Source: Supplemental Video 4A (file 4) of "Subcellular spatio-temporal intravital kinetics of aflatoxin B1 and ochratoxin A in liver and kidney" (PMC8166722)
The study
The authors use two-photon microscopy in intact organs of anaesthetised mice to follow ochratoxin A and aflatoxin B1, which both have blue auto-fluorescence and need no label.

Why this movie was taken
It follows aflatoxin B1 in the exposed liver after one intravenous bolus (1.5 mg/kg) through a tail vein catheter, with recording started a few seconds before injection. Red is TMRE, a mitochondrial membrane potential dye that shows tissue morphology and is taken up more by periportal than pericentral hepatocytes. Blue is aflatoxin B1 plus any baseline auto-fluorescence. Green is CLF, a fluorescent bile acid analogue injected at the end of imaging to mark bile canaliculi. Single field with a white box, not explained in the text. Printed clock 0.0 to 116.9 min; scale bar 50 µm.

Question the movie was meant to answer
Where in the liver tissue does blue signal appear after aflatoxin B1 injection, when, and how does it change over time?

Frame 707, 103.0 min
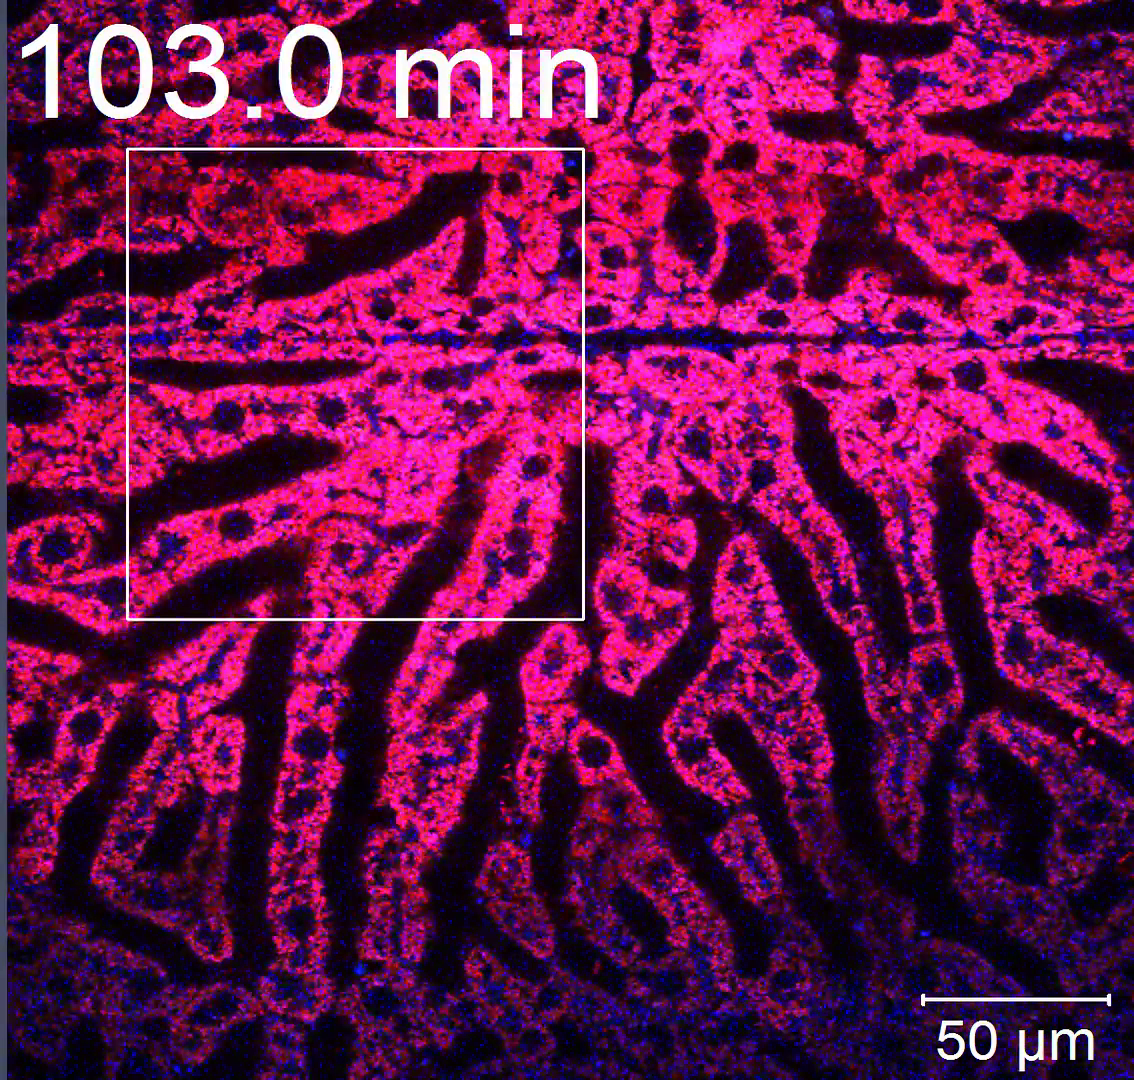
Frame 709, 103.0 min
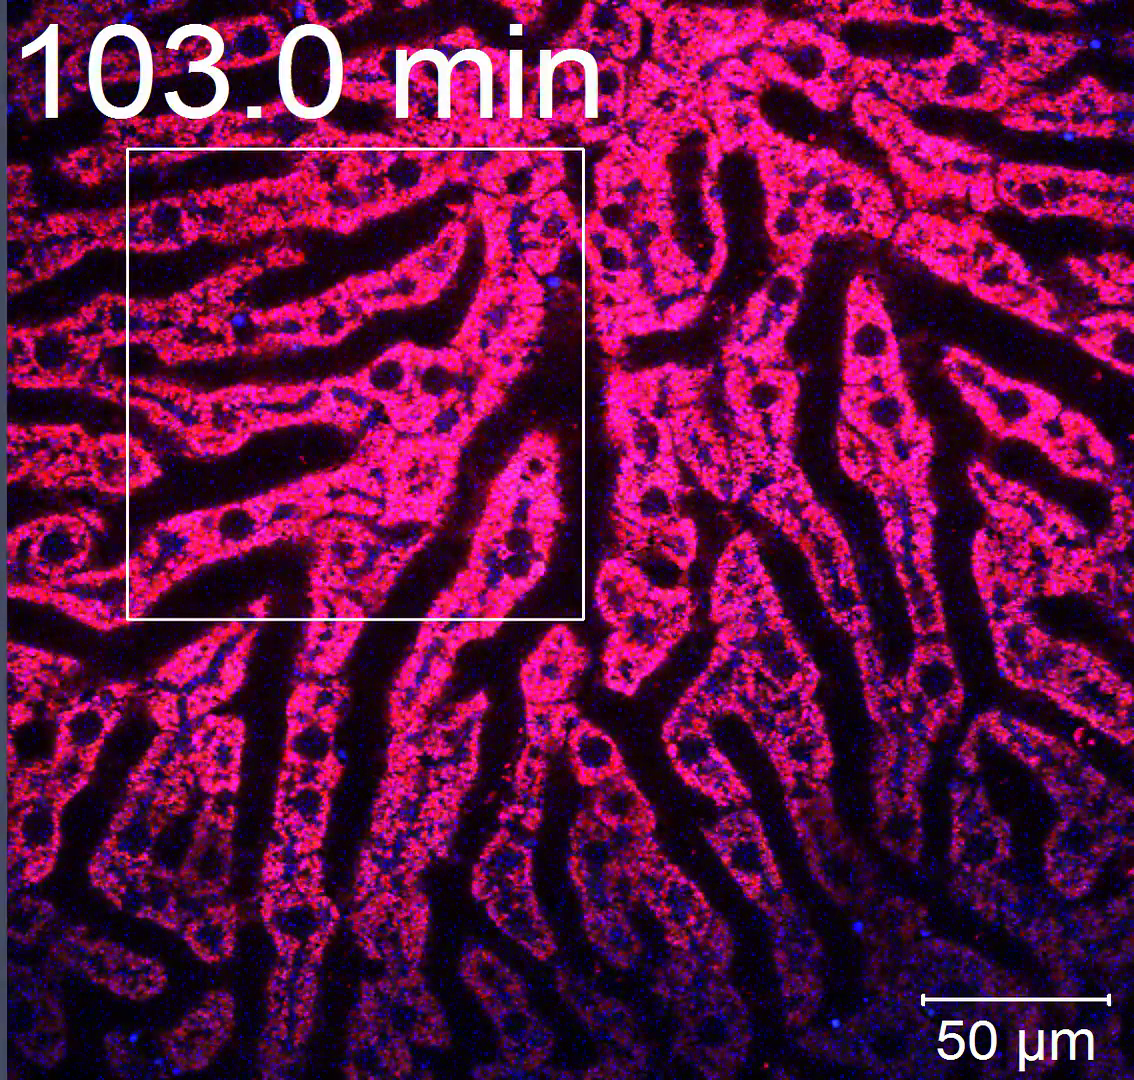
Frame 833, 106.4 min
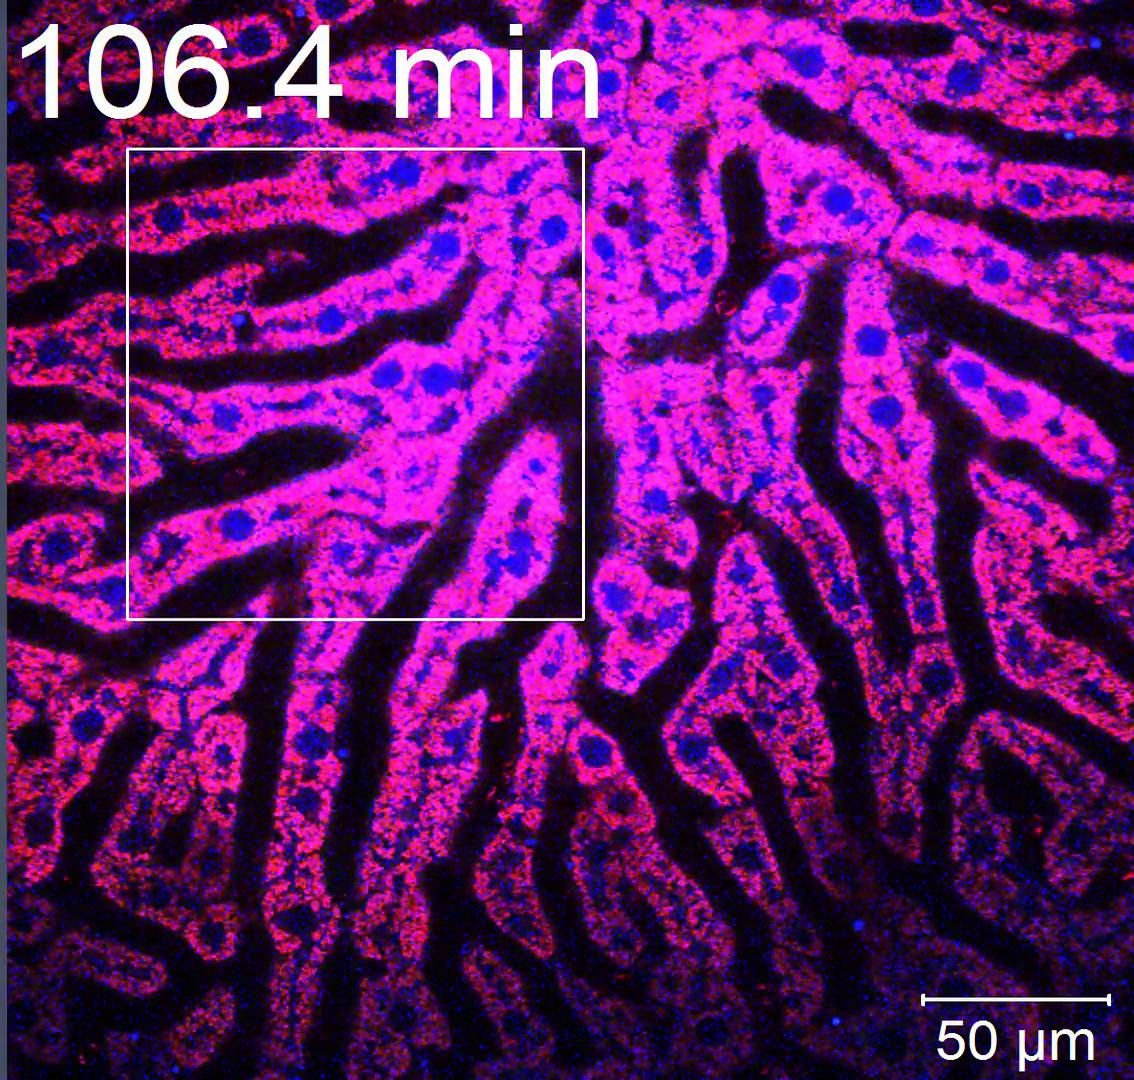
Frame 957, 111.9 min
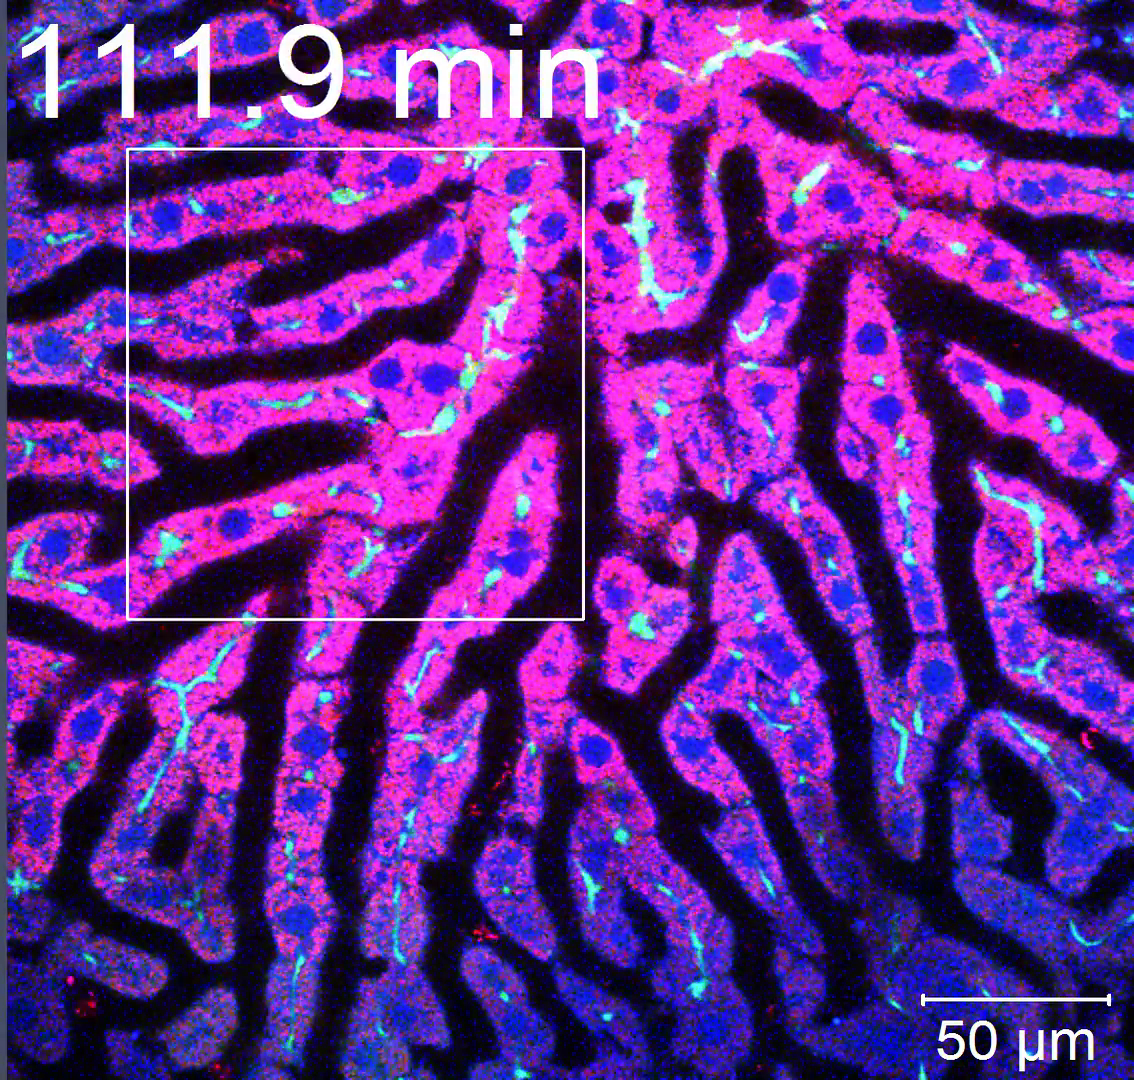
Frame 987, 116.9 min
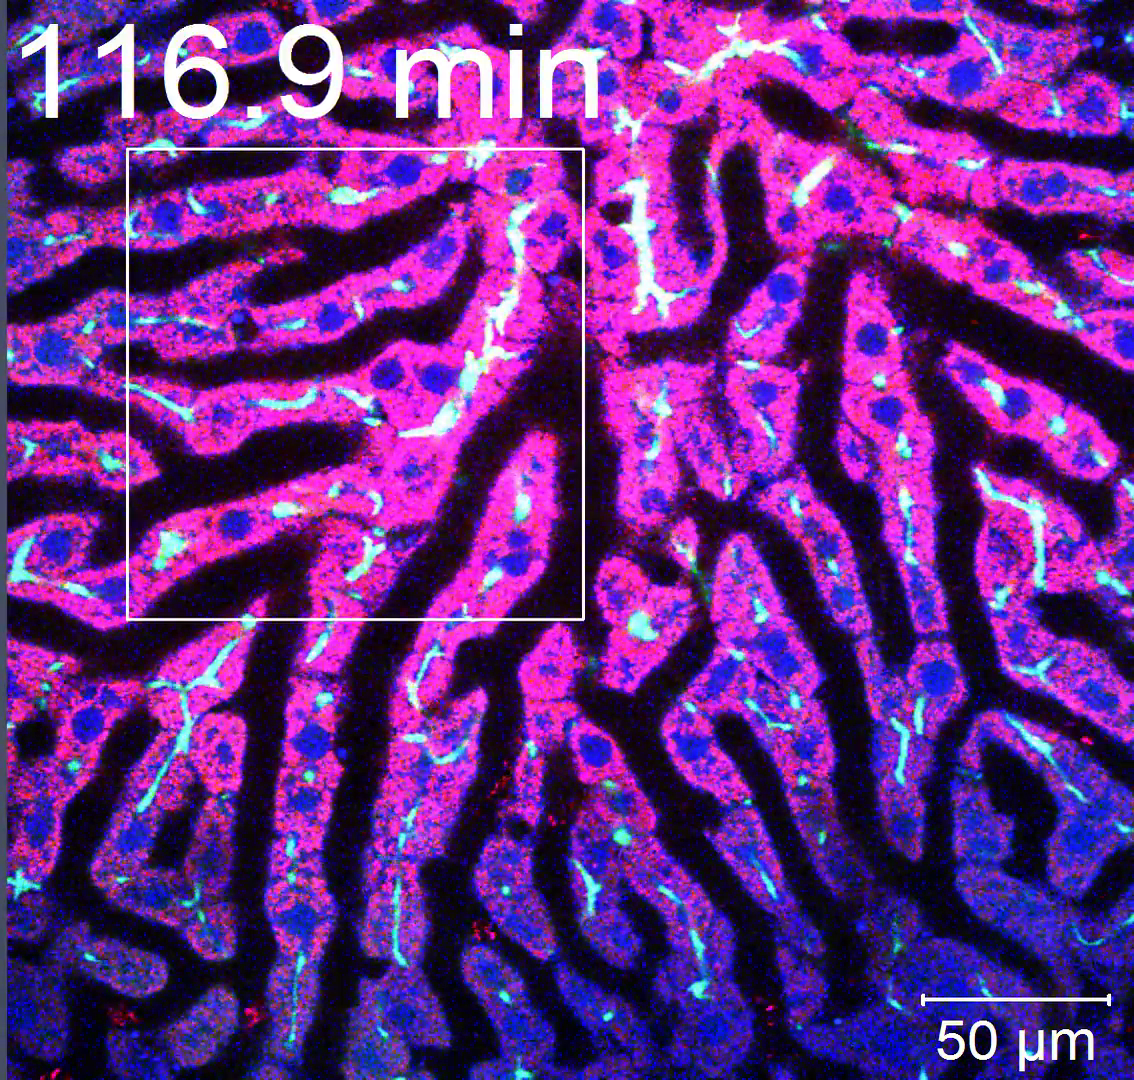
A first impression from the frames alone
CLF reaches downstream blood before the second toxin wave fills the downstream cells, so slow blood delivery alone cannot explain the delay. Seen: toxin is climbing in central cords by 105.7 min. CLF, which first shows in sinusoids near 106.5 min, outlines the sinusoids of the lower cords by about 107.1 min. The lower cords are then still toxin-poor, although toxin entered the tissue first; they fill strongly by 111.9 min. Inference: CLF acts as an accidental transit marker, showing that blood crosses the field in well under a minute or so. The 2 to 4 minute toxin lag would then come from upstream hepatocytes holding toxin and letting it pass late, by saturable binding or by release and recapture. The lobule would behave like a chromatography column. This also weakens the notes' suggestion that slower delivery explains the longer lag. CLF may be extracted less than the toxin, and the time course of each injection is unknown.

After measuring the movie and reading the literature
A later dye crosses liver faster than toxin
In one field of one mouse liver, a second wave of blue signal, probably aflatoxin, took about 75 to 95 seconds to spread 100 µm away from its entry area, while a green dye that entered later took about 16 seconds, so slow blood flow alone does not explain the toxin's delay.

Tests that would settle the mechanism cannot be run on this material: no inert plasma tracer, no dose series, no recorded input and only one CLF injection. What follows is one field in one mouse.

Liver blood runs from periportal to pericentral cells, so a substance that hepatocytes seize should arrive downstream later than the blood carrying it. CLF, a bile-acid dye given to mark canaliculi, serves as an accidental clock.

The second blue wave starts in TMRE-rich cords at about 105.5 min and spreads outward. CLF enters 0.85 min later. Across 97 tiles the toxin front takes 73.5 s per 100 µm (95 at the higher threshold), the CLF front 16 s. Because distance was partly defined by toxin timing, I also grouped tiles by TMRE: lags are 0.86 and 0.23 min. At 107.1 min the farthest bin holds 16% of its maximum blue and 79% of its CLF maximum.

Actual overtaking is limited to the far edge. CLF came first in 10 of 17 far tiles at low thresholds, 14 of 17 at higher ones and 0 of 25 near tiles. At 85-110 µm, and by median in the TMRE-low fifth, toxin still led.

Slow blood delivery alone is therefore unlikely in these minutes. Ochratoxin, poorly taken up, filled sinusoids within 1-2 frames in two other movies, one with a weak TMRE trend. Uptake by upstream cells is the best explanation. Release and recapture, the chromatographic part, is not shown: upstream blue falls as downstream rises, but excretion would do the same. The inlet rose for over a minute, so a prolonged input removed upstream, the reader's own refuter, stays open.

One result limits the claim. After the first dose the toxin front took only 8.5-9.8 s per 100 µm, faster than CLF later. The long lag is not fixed. Saturable retention would explain the contrast; so might clipping, input shape, plasma binding or a liver changed after 100 min. The second input is undocumented and may be toxin left in the catheter. The claimed 2-4 min lag is 1.3-1.5 min at onset.

A separate aflatoxin movie shows a lag of about 2 min, without CLF; file 5 is the same recording. The paper reports later pericentral peaks (Table 3, Fig. 5), but discusses clearance and mentions neither the CLF comparison nor a second liver wave.

Verdict: observation confirmed in one field, with limited overtaking; slow delivery alone disfavoured; chromatographic reading open. The mechanism is of a long-known kind (established knowledge).

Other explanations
1. Slow blood delivery alone: about 0.05. Against: CLF front 16 s per 100 µm in the same minutes. Limit: one injection, one field.

2. Prolonged input fully taken up upstream until uptake there saturates or equilibrates, without release: about 0.4. For: inlet cells rise until about 106.7 min. This is the first reader's own stated refuter and is NOT excluded.

3. CLF differs in input shape and extraction: true, contributor. Its timing remains an upper limit on transit, but the two fronts are not a matched pair.

4. CLF bleed explains late downstream blue: about 0.05 as main cause; correction removes about 20-25% of peak blue and delays arrival.

5. CLF push delivered more toxin or altered uptake or flow: about 0.15 as contributor. For: far blue starts near CLF arrival. Against: arrival is graded from 105.5 min.

6. Fast first and slow second front due to changed liver state, plasma binding, input shape or clipping, not saturation: about 0.5, not excluded.

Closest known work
Nearest opened: PMC8166722 (source, opened). Same: aflatoxin reaches peak later in pericentral cells (Fig. 5, Table 3). Left as new: timing of CLF against toxin in one field, the unreported second wave, and the fast first versus slow second front.

PMC9525345 (passages opened): same group, ochratoxin and albumin; zonal damage, no travelling front in the passages read.

PMC11579514 (passages opened): intravital fluorescent bile acid; passages found concern kidney zonation.

PMC7492636 (not opened, search text only): virtual lobule drug perfusion models.

From memory, untested: Goresky's indicator-dilution 'delayed wave' and classical zone 1 before zone 3 uptake of highly extracted compounds. These make the mechanism expected. Ten searches covered only open papers' titles and abstracts, so absence in print is weak.

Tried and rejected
Nuclear masks from the second epoch were not used for first-wave lags (field shift, baseline mismatch). Half-maximum times were not used for the first wave's main comparison because of clipping. The linear kernel test is weak: first-wave kernels predict second-wave +40 at 105.98 min in the far bin against 108.28 observed, but the first-wave inlet is clipped, and the reverse fit in the far bin was degenerate (rms 4.8). File 5 was rejected as a repeat because it is the same recording. Tests needed but impossible here: inert plasma tracer with the toxin, varied dose, recorded input, a second CLF injection.

